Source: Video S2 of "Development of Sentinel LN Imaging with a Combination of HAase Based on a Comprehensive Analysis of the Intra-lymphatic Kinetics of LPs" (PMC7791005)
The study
The authors inject fluorescent liposomes (LPs) of different sizes and surface charges into mice and follow how they travel through the lymphatic system, from the first (primary) lymph node to the next, and which lymph node cells take them up. The aim is a probe for imaging sentinel lymph nodes.

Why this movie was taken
It is one of a pair of intravital confocal laser microscopy recordings, one with neutral and one with anionic (negatively charged) LPs; this is the anionic one. Green is CD11c-EYFP, a reporter typically marking dendritic cells and also some lymph node macrophages. Red is sulforhodamine B, used in the study as the aqueous marker of LPs. Single panel, 3D view in a box with tick marks; no scale value is printed. The clock runs from 0:00:00 to 0:19:50 (h:min:s), about 10 s per frame. LP size (probably medium, about 130 nm), which node is imaged, the injection site and the injection time relative to the clock are not given in the main text.

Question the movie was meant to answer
How does the anionic LP signal in the lymph node change over about 20 min, where is it, and how does it relate to the green cells?

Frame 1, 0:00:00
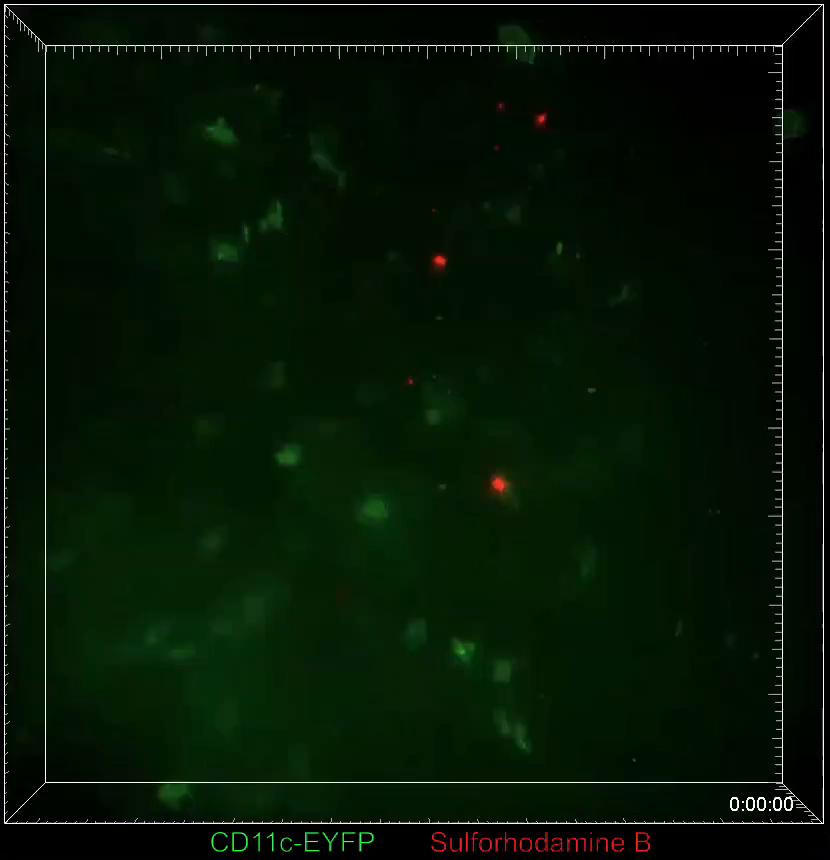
The lymph node filters lymph. Fluid enters beneath its capsule, runs through sinuses lined by lymphatic endothelium and patrolled by macrophages, and leaves through the medulla. Dendritic cells sit in and beside this path, sampling what passes. In other lymph node studies, sinus macrophages capture particles within minutes, and negatively charged surfaces often favour capture through scavenger receptors. This recording tests whether anionic liposomes, followed by sulforhodamine B in their aqueous core, stay in the flowing lymph, lodge along the sinuses or enter cells, and whether those cells express CD11c.

At the start, the node holds scattered CD11c-EYFP cells, some compact and others angular or elongated with short processes, as expected of dendritic cells, although the reporter also marks some macrophages. The hazy EYFP signal between them probably comes from cells deeper in the tissue. Almost no liposome signal has arrived: sulforhodamine B appears only in a few compact spots, with no filled channel or labelled network. The larger spots could be cells that already hold liposomes, clumps or autofluorescent cells. One lies against a CD11c-EYFP cell, but overlap in this 3D projection cannot prove uptake. The node therefore appears to be at or near baseline, before substantial liposome delivery to this region.

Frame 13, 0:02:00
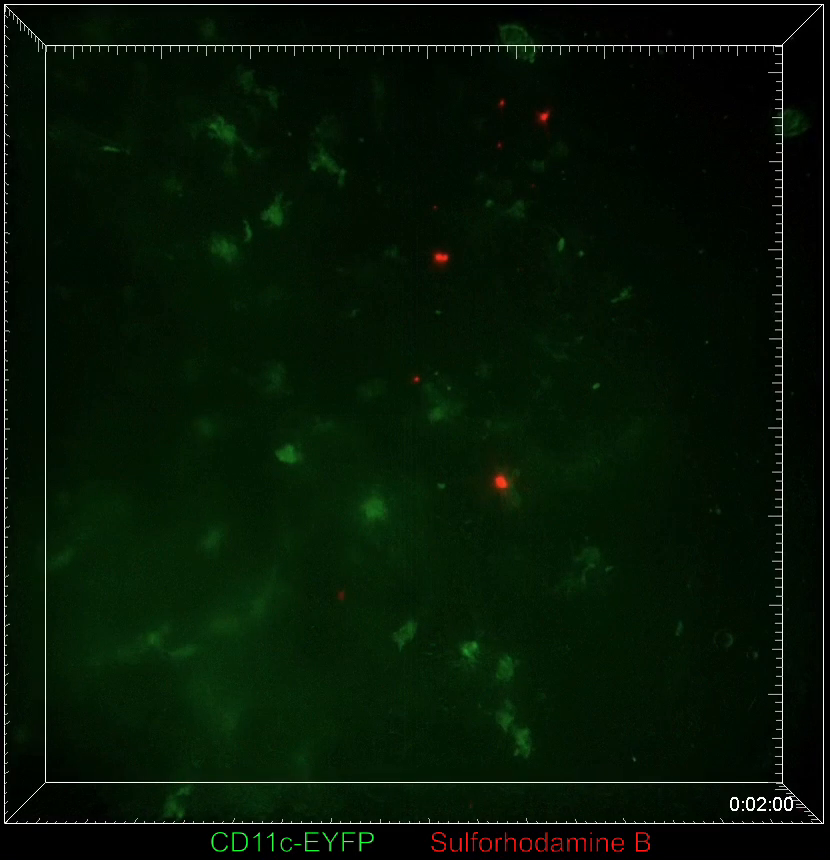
The node still receives almost no new liposome signal over these two minutes: no sinus fills with sulforhodamine B, and no labelled network appears around the CD11c-EYFP cells. The existing deposits keep their places apart from a slight shared drift, so they are not riding in flowing lymph. They are probably held inside cells or stuck to tissue, though autofluorescence remains possible. The small deposit deep among the CD11c-EYFP cells was already faintly present at the start, so its clearer outline is not evidence of an arrival.

The CD11c-EYFP cells also stay near their starting positions, and many now show ragged edges and short processes, which fits resident dendritic cells or sinus macrophages sampling locally. Because the picture sharpens over this interval, this is not evidence of activation, and the compact outlines I noted at first were partly blur. The deposit touching a CD11c-EYFP cell keeps that contact, which suggests a stable association but does not show uptake.

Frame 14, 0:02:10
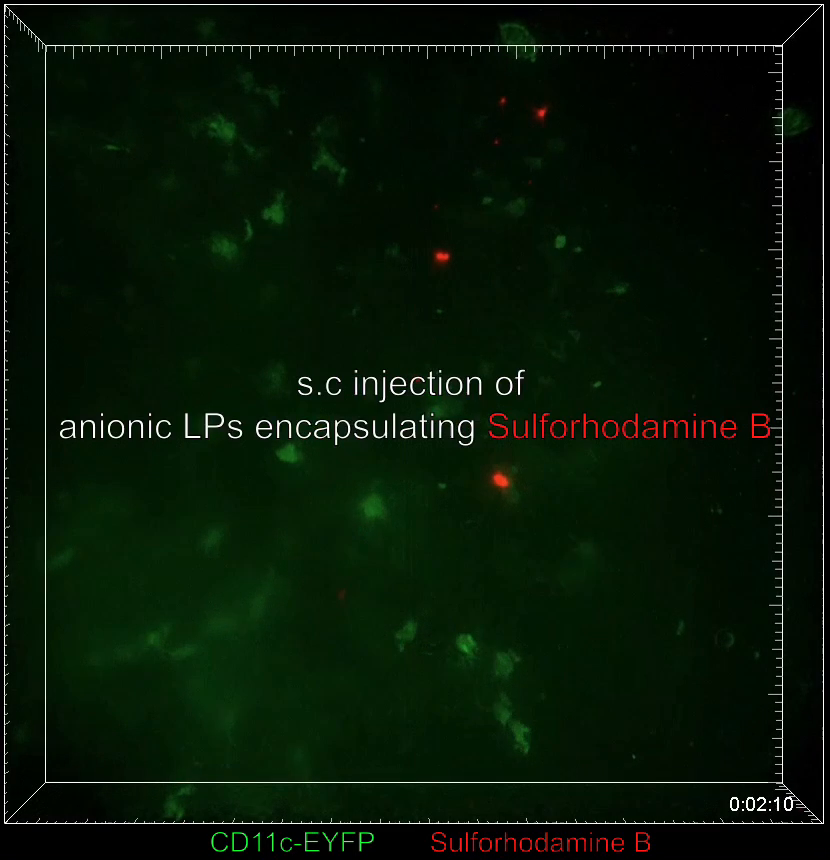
The liposomes now enter the skin rather than the node: the on-screen caption marks a subcutaneous injection at about this time, which supplies the missing starting point. From the injection site they must cross the interstitium, enter initial lymphatics through the gaps between overlapping endothelial cells, and be carried by lymph to the node. Known particle studies suggest this can take seconds to minutes, depending on site, volume and particle size.

The node itself has not visibly responded. The CD11c-EYFP cells keep their positions, with small outline changes that fit slight shifts in focus, and no new sulforhodamine B signal fills a sinus.

This timing corrects my earlier suggestion that the compact spots might be cells holding injected liposomes: they predate the marked injection, so they are more probably autofluorescent cells or debris, unless an earlier dose was given. The first two minutes therefore serve as the baseline, and contact between a spot and a CD11c-EYFP cell should not count as liposome capture.

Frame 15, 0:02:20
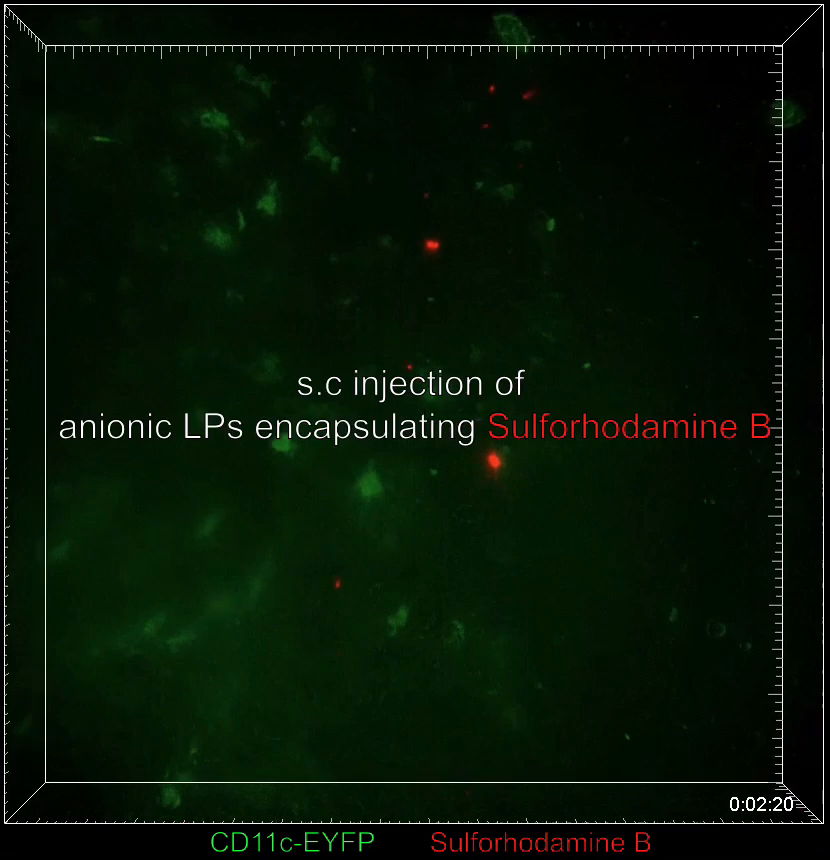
The node is pushed or tilted as a whole just after the marked injection, but no liposomes have visibly reached it. CD11c-EYFP cells and the older sulforhodamine B-channel spots all shift the same way within 10 s, by slightly different amounts. Cells crawling independently would not move together like this, so the tissue itself has moved, probably from handling the animal, the pressure of the injected fluid or breathing.

A group of CD11c-EYFP cells deep in the field fades at the same time. Dendritic cells could not leave or die together this fast, so they have most likely dropped out of the imaged volume.

The small deep spot sharpens with this change in depth, and a spot near the centre becomes visible where the caption lettering may have hidden it. Neither is good evidence of arrival, because no sinus fills and no cells become newly labelled. The liposomes are probably still in the skin or the afferent lymphatics.

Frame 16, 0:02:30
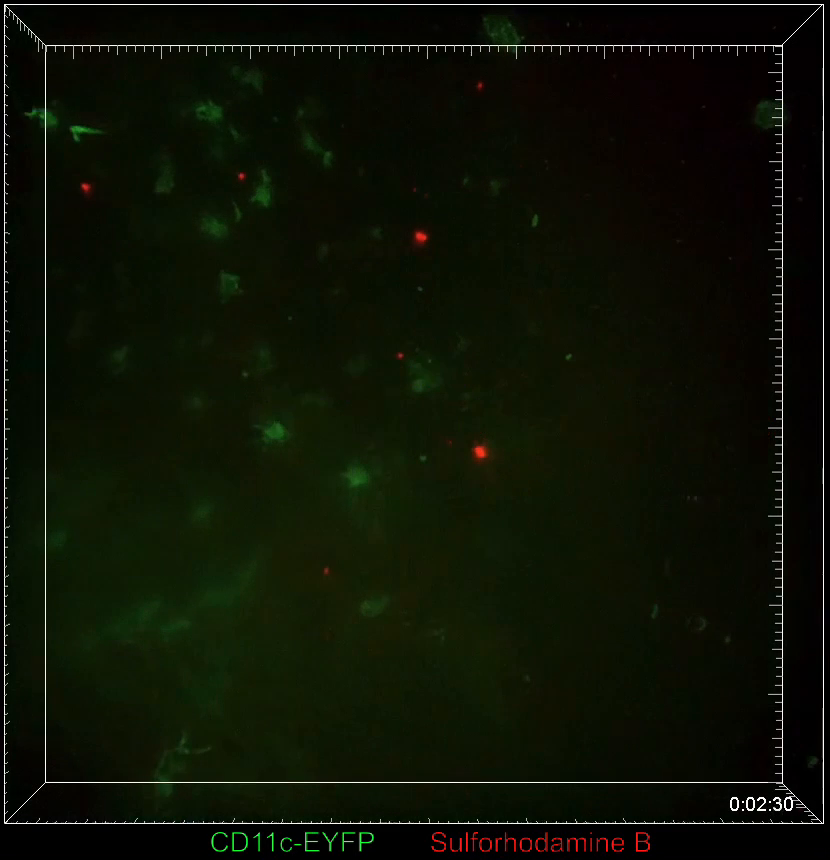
The node may be receiving its first trace of sulforhodamine B: a faint, diffuse haze now tints the tissue, strongest around an oval CD11c-EYFP cell and weakest across the side with few CD11c-EYFP cells. Within about 20 s of the marked injection, this could be light from liposomes, or leaked free dye, in lymph outside the focal plane. The uneven spread argues against a uniform change in background, but the EYFP background falls at the same step, so the view itself has changed and only a continued rise would confirm arrival.

The tissue is still moving. The persisting spots and CD11c-EYFP cells shift together again. Most of the cells that faded 10 s earlier do not return, while other CD11c-EYFP cells with sharp processes come into view elsewhere on the cell-rich side, so the imaged depth has probably changed rather than cells dying or arriving. Two compact spots appear among the CD11c-EYFP cells there while two of the small ones near the upper edge vanish, so this exchange probably reflects the same depth change, although arriving aggregates cannot be excluded. No CD11c-EYFP cell has clearly filled with dye.

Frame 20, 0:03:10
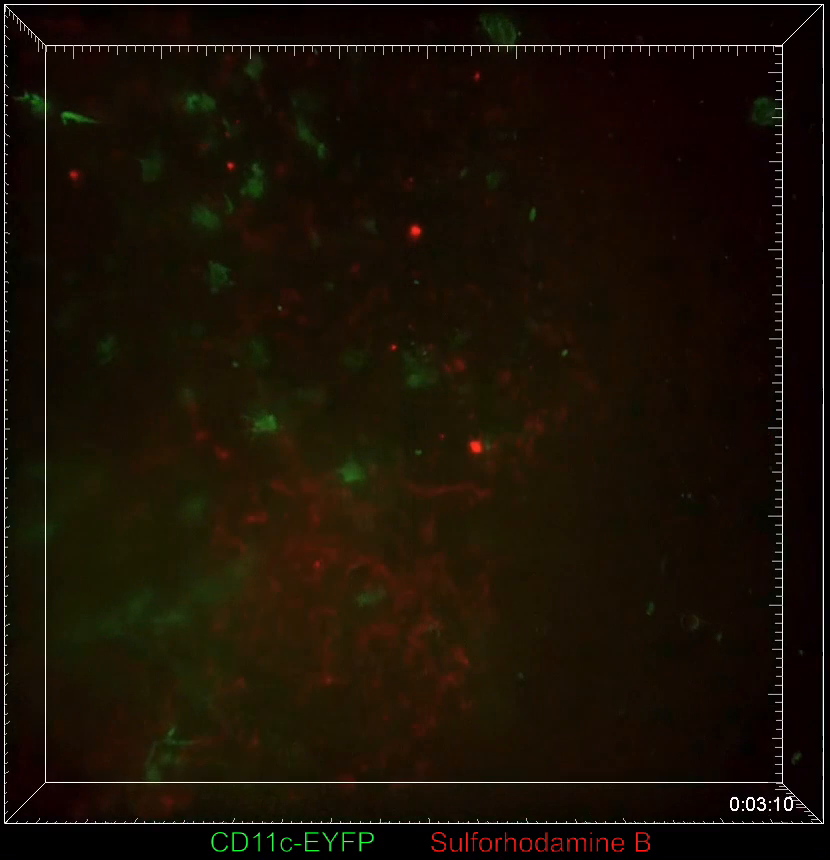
Liposomes have now reached the node, and their signal is building on a fixed scaffold within a minute of the marked injection. The sulforhodamine B haze rises first. Faint strands emerge from it at about 0:02:50, then brighten in the same places into a winding, branched network, densest in the region near the oval CD11c-EYFP cell and patchier among the cells beyond. The continued rise supports the haze at 0:02:30 as the first arrival.

Because the strands brighten in place instead of streaming past, lymph is probably delivering liposomes to sinus walls or to sinus macrophages, where anionic particles may bind scavenger receptors. Filling of narrow sinus channels would look similar. Reticular conduits are less likely, since they normally exclude particles of about 130 nm, though leaked free dye could enter them.

The network mostly runs between CD11c-EYFP cells, which hold their positions without clearly filling, so early retention seems to involve mainly other cells or surfaces.

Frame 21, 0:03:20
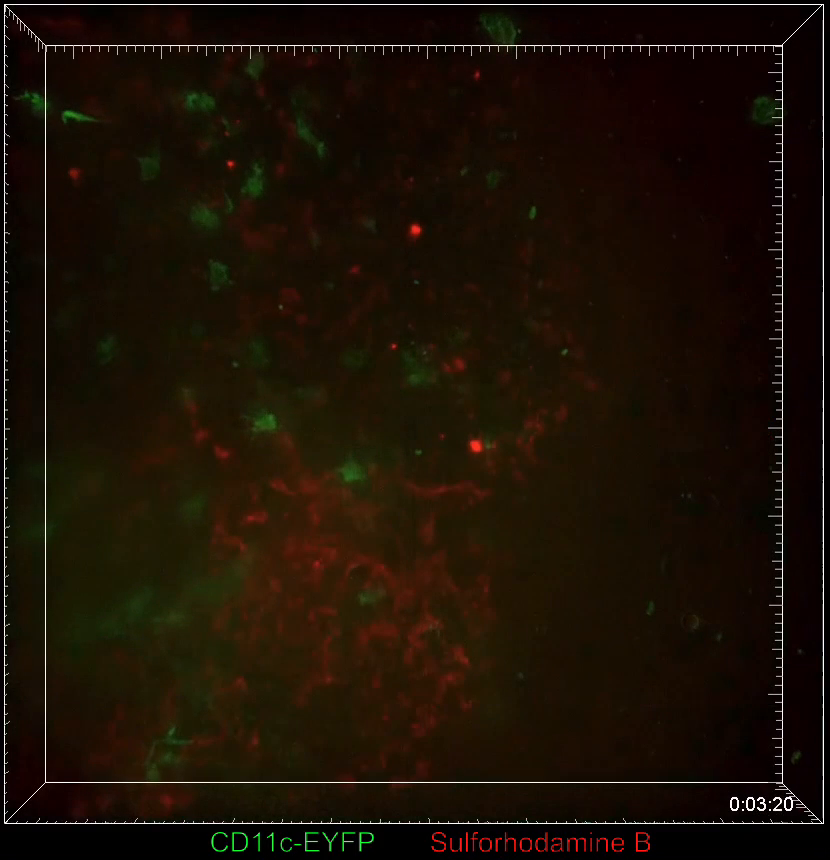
The node keeps accumulating liposomes on the same scaffold: over these 10 s the strands brighten where they already lay, and fainter segments between them become traceable, so the network looks more continuous around the oval CD11c-EYFP cell and out toward the branched cell at its edge. The CD11c-EYFP cells do not sharpen or brighten in step, so a focus shift alone is unlikely to explain this.

No front of dye sweeps through. The small gaps between strands, including one beneath an arching strand beside the oval cell, stay dark, so the liposomes are not spreading freely into the tissue. That would fit a sinus labyrinth winding around packed lymphocytes, with liposomes in the channels or on the macrophages and endothelium lining them, though this movie labels neither. The CD11c-EYFP cells hold position and still show no clear filling; strands that pass close to them do not demonstrate uptake.

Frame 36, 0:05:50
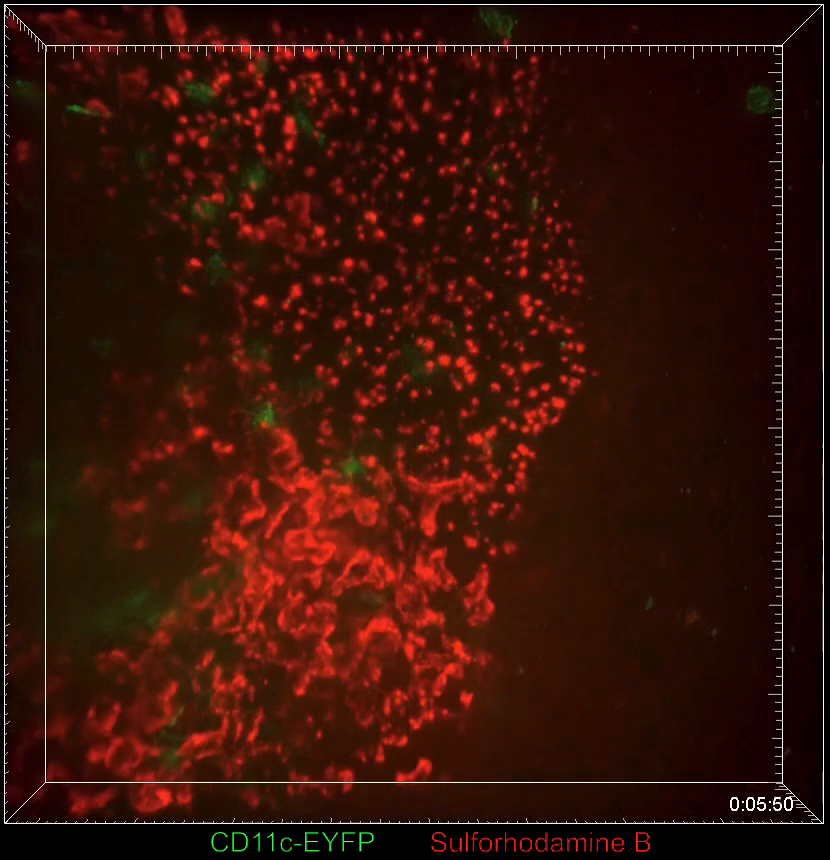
The node now concentrates liposomes in two kinds of place. The early network brightens steadily into thick, looping strands, while a field of separate, fairly evenly spaced spots emerges next to it. The spots are faint at about 0:03:40 and numerous by 0:04:40, and they trail the network, passing half of their present brightness some 10 to 20 s later. Apart from a slow drift shared by the tissue, they brighten where they first appear and the gaps between them stay dark, so liposomes are being captured locally rather than streaming past or filling an open channel.

The spots probably mark subcapsular sinus macrophages or their protrusions, though they could also be openings in the sinus floor. The network resembles the meshwork of reticular endothelium and medullary sinus macrophages that traps lymph-borne dextran at the border between the subcapsular and medullary sinuses in mice (PMC9251010). Neither is labelled here. This weakens my channel-filling alternative, at least for the spots.

Most signal lies outside the CD11c-EYFP cells, which hold position, and none fills throughout. A few do carry discrete deposits: one at the base of a spiky cell beside the network from about 0:03:50, and one over a dim cell among the spots from about 0:04:30. Binding, early uptake or a loaded neighbour above or below would look alike.

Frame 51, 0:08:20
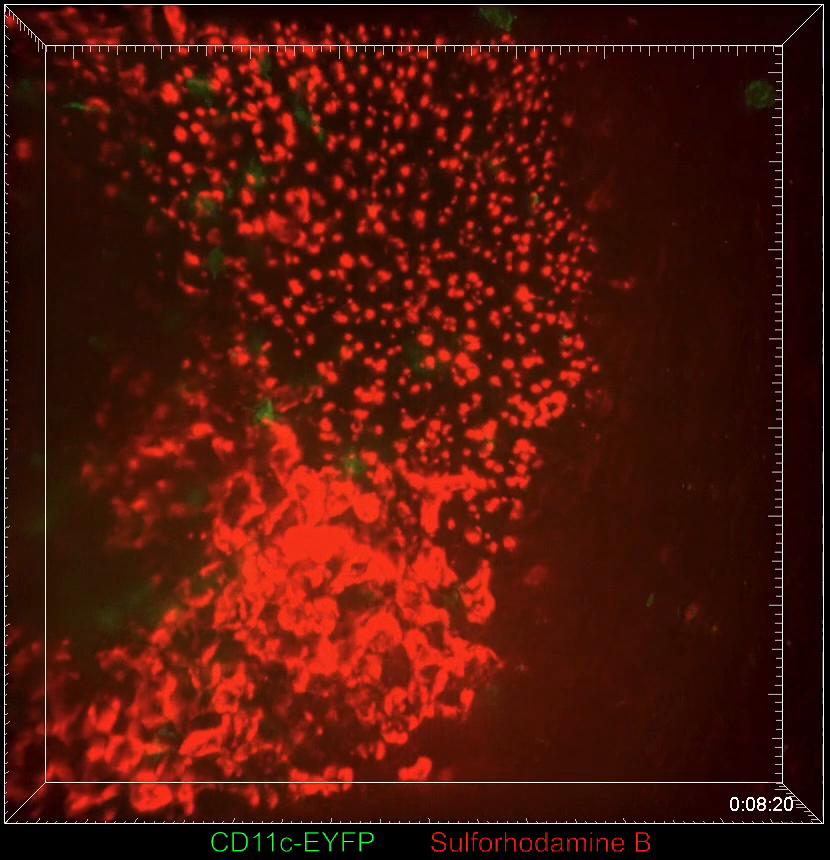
The node is still trapping liposomes faster than it loses them. Lymph probably keeps draining the skin depot past the same capture sites, since strands and spots brighten in place and no new front crosses the tissue. The network gains most: its core fuses into a nearly solid mass from about 0:07:00, while cell-sized dark gaps persist around it. That fits liposomes building up on or inside sinus macrophages and lining endothelium around unlabelled cells. The display is saturating there, so apparent thickening is partly glare, and a plateau would be hidden.

The spots enlarge and brighten but mostly stay separate. Some near the outer edge form small rings or clusters, and one large spot shows a thin labelled process from about 0:07:00, as expected if dye outlines macrophages and their protrusions. A few faint deposits now appear just beyond that edge, so the border I called the limit of capture is not absolute.

The CD11c-EYFP cells stay in place and none fills throughout, but the deposits on a few of them persist and brighten with the field. Two cells beside the network look dimmer, though bright neighbouring dye or depth could explain that.

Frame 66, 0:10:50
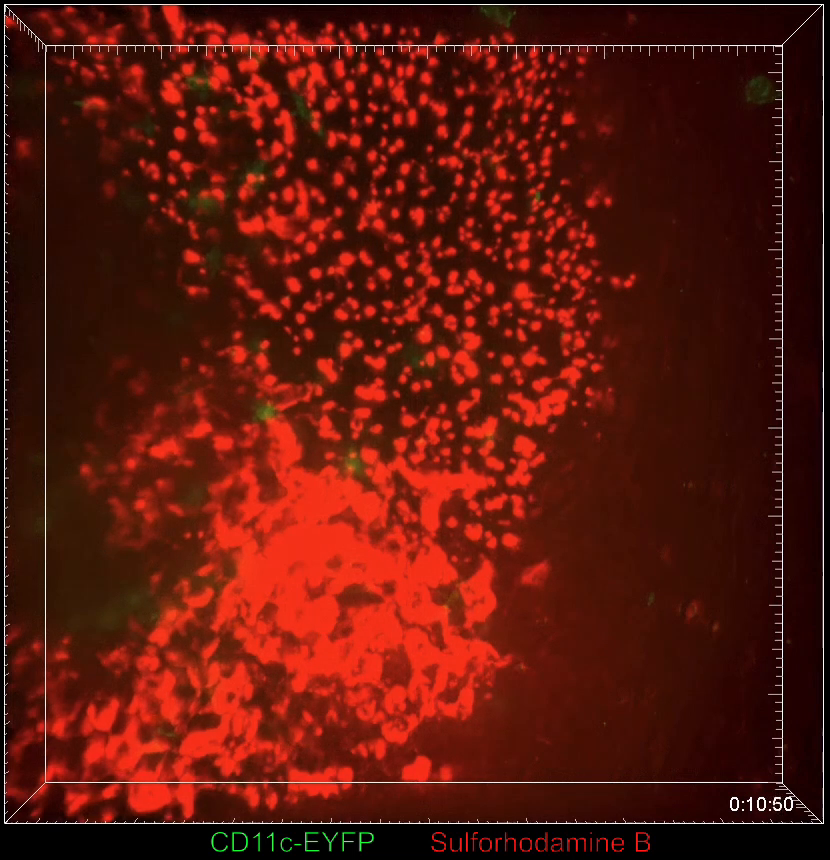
The node keeps loading the capture sites it already has, about 8 minutes after the marked injection, but more slowly. The dimmer spots, which are still within the display range, brighten at about a third of their rate over the previous two and a half minutes. The skin depot may be delivering less, or these sites may be approaching their capacity; the movie cannot separate the two. Strands at the heart of the network thicken until most gaps between them close, while spots widen in place and mostly stay separate. Saturated signal and glare exaggerate the fusion, so it does not show that barriers between cells have broken down.

Some small rings near the outer edge are filling in. Dye bound at cell surfaces may be moving inside, but glare could also close them. The deposits beyond that edge strengthen and grow in number without the spots themselves moving outward, so capture there is real but sparse.

One CD11c-EYFP cell lies in a gap within the network that stays largely free of dye despite heavily loaded neighbours, apart from a small dual-signal point at its rim from about 0:10:00. A cell at the network's upper margin also carries small dual-signal points. Proximity alone therefore does not ensure strong uptake. One cell I called dimmer beside the network is clearer again, arguing against EYFP loss.

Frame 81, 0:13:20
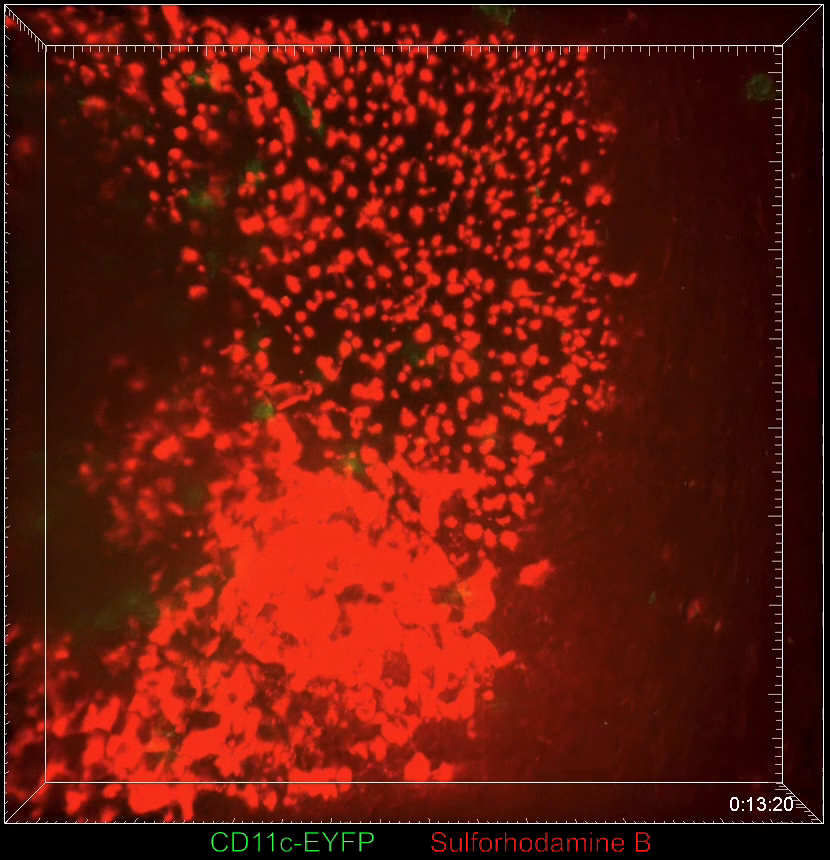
The node is still retaining liposomes about 11 minutes after the marked injection, but the main change is now at its edges and in its gaps. The network's core closes further, though a few cell-sized gaps persist inside it, probably unlabelled cells or spaces that the liposomes do not enter. Saturation still hides whether loading there is slowing, but the dimmer spots, which do not saturate, gain less again than in the interval before. The spots hold position, and more become visible along their outer border, so weaker or slower capture sites there may be filling, although a slight depth shift could also reveal them.

The CD11c-EYFP cell in the network gap changes from about 0:12:00. A small patch of mixed EYFP and sulforhodamine B signal appears over the loaded strand beside the gap, is strongest near 0:12:50 and has weakened by 0:13:20. The cell may be extending a process over a loaded neighbour, or binding liposomes there; the projection cannot tell these apart. The small deposits on other CD11c-EYFP cells persist, including those at the network's upper margin, but none of those cells fills throughout.

